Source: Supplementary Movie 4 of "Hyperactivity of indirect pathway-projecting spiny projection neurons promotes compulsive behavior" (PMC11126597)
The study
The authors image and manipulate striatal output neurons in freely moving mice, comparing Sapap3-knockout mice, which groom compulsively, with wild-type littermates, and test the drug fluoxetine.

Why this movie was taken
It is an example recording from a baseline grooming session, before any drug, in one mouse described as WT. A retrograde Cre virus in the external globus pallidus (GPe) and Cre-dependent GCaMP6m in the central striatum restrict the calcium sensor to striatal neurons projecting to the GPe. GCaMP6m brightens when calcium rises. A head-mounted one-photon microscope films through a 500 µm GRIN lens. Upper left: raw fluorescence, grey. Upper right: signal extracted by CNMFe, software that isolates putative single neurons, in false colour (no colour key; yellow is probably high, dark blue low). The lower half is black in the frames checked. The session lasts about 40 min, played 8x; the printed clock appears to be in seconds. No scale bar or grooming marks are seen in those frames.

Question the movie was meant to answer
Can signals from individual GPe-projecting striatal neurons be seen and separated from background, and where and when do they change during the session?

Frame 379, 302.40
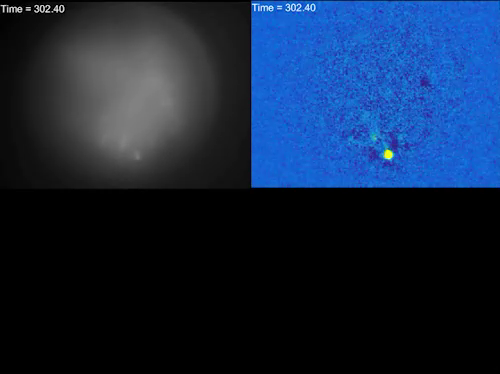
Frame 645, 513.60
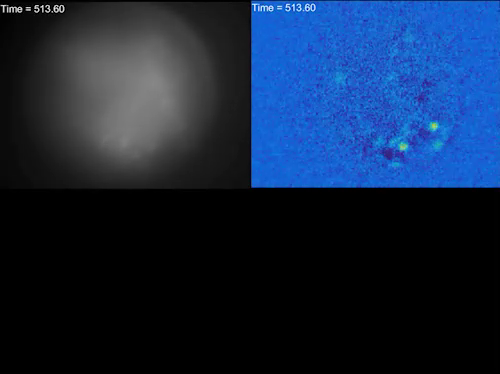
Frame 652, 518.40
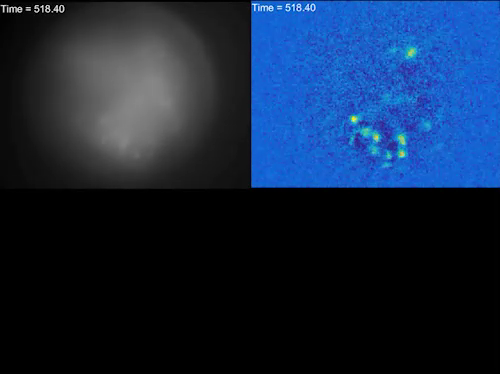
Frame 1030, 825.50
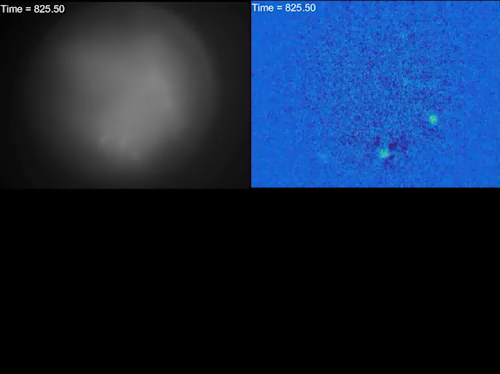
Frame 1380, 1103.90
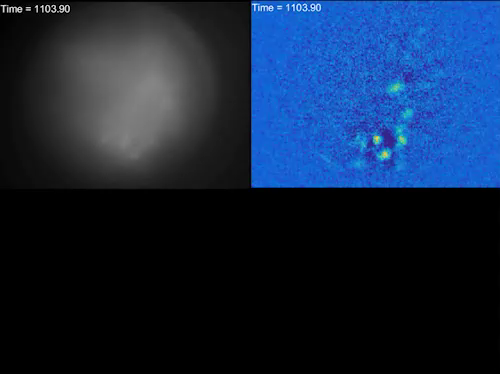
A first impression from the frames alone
A recurring pair, often a triad, persists for over half an hour amid changing partners. Frames: the same two sites are elevated together at 278, 484, 518, 1103, 1415, 2279 and 2308 s. The site below them joins at 484, 518, 1103 and 1415 s. That lower site also appears with only one of the pair at 302, 1175 and 1243 s. The notes stress partner swapping and link a few of these moments, but not the whole series. Inference: a stable small ensemble may sit inside otherwise flexible recruitment, perhaps through shared cortical or thalamic afferents. Background: these cells need strong convergent input to fire. The sites may simply be the most active ones, so chance co-activation has to be excluded.

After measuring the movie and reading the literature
Two flashing "partner cells" may be one cell
In one mouse, two bright spots in the striatum flash together in 24 of the 33 sampled frames where the right one is active, with closely matched brightness, so they may be one neuron seen twice rather than two cooperating cells, though this could not be proved.

What could not be tested comes first: timing faster than 4.8 s, behaviour, and a second focal plane. The cause proposed below is therefore an inference.

The first reader saw two spots that light together through the session, often with a third below, and proposed a stable small ensemble of striatal neurons projecting to the globus pallidus.

The pair is real. Both spots appear at 7 of 7 listed times. The left spot is active in 24 of the 33 frames where the right one is; about four are expected. It is the strongest of 591 pairs, and a shuffle preserving site rates and population activity never exceeded 12. Image drift was negligible, and the raw panel shows both spots.

The triad is weaker. The third site is present at 3 of 4 listed times; at 1104 s another spot lies beside it. If the pair is one unit, the third joins 7 of 24 times against 3.2 expected, which does not survive correction over 33 sites.

Are the two spots two neurons? Their brightness is matched (r=0.92 over 24 joint frames), the highest of 30 pairs; the next is 0.71 and the median 0.03. Factorisation placed both in one source and left the third out. Many left-only events belong to an overlapping neuron just below, seen alone at 1344 s. This favours one source seen as two spots.

Other results go against that. With templates learned in one half and tested in the other, the spots correlate at 0.69-0.82, while halves of an isolated spot reach 0.93-0.98. Between 2 and 9 of 22-30 right-spot frames lack the left, and 3-13 of 20-35 the reverse; the isolated spot shows 0-5. One of six runs nearly separates them, and raw amplitudes correlate at only 0.68. Crowding may explain this, but crowded controls were too variable to say. I put one source at about 60% and two co-driven neurons at about 28%. What would split a single source is untested; no vessel was evident.

No matching pair appeared in 3 of 3 other movies, one session each. The paper's figures for this experiment, Fig. 5 and Supplementary Fig. 10, do not plot pairs. The nearest paper opened, on CNMF-E, already warns that one neuron can be split and must be merged (PMC5871355). For this one pair, the stable-ensemble reading is not supported, and a probable imaging duplicate is the best but unproven account.

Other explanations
1. Two separate, strongly co-driven neurons, about 28%. For: held-out dissociations above those of a clean single spot; coincidence beyond rate and population. Against: matched amplitudes, highest of 30 pairs; shared component. This could be part of a small ensemble, but only a pair was shown.
2. Shared neuropil or local background, about 8%. For: one-photon imaging; a band near B at 1733 s; raw tail from B to about (133,156). Against: other sites are no more active in A-B frames (1.71) than average (1.82); two compact spots in the extracted map.
3. Chance from the most active sites, under 1% for A-B. For C it is not excluded.
4. Motion or focus change, about 2%: shift SD about 0.1 px; focus not directly tested.
5. CNMFe inventing one spot, about 1%: both are in the raw panel.
A true triad (a subset of rival 1), about 5%: C with the twin component 8 frames against 3.3, p=0.01 uncorrected, r=0.18; corrected site test fails.

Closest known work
Nearest: PMC5871355 (CNMF-E, passages opened). Same: one neuron can be mistakenly split into components and must be merged, using spatial and temporal correlation. Differs: two spots 26 px apart might escape a spatial rule (my inference); not an example in the passages read.
PMC7685710 (opened). Same: uncorrected GRIN aberration inflates pair correlation, more toward the edge. Differs: two-photon, neurons under 20 µm apart, no two-lobed neuron in passages read.
PMC11057506 (opened). Same: striatal microendoscopy in free mice, warns of spurious correlation from out-of-focus somata; mean pair r about 0.005. Differs: averages, not one pair.
PMC12844889 (opened). Same: shuffle-normalised co-activity greater among nearby SPNs. Differs: direct pathway, distance curves.
Barbera 2016, Parker 2018 and Klaus 2017: not opened, known only from those papers.
Left as new: only the description of this one pair; no new kind of finding.

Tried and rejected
Rejected: chance and population surges for A-B; drift and duplicated frames; software invention.
Weakened: the stable triad. A fixed optical ghost: Movie 1 has pairs at about 26 px but amplitude r only 0.37-0.38.
Unsettled: defocus ring (hint in raw seed maps; clean frames show two spots); vessel shadow (none evident); soma plus process.
My own first claim of near-identity with single-spot halves was softened: a check used templates from the same data, and held-out correlations are lower than for isolated C.
Not testable: behaviour (no grooming marks), sub-second timing (4.8 s sampling), focus change.

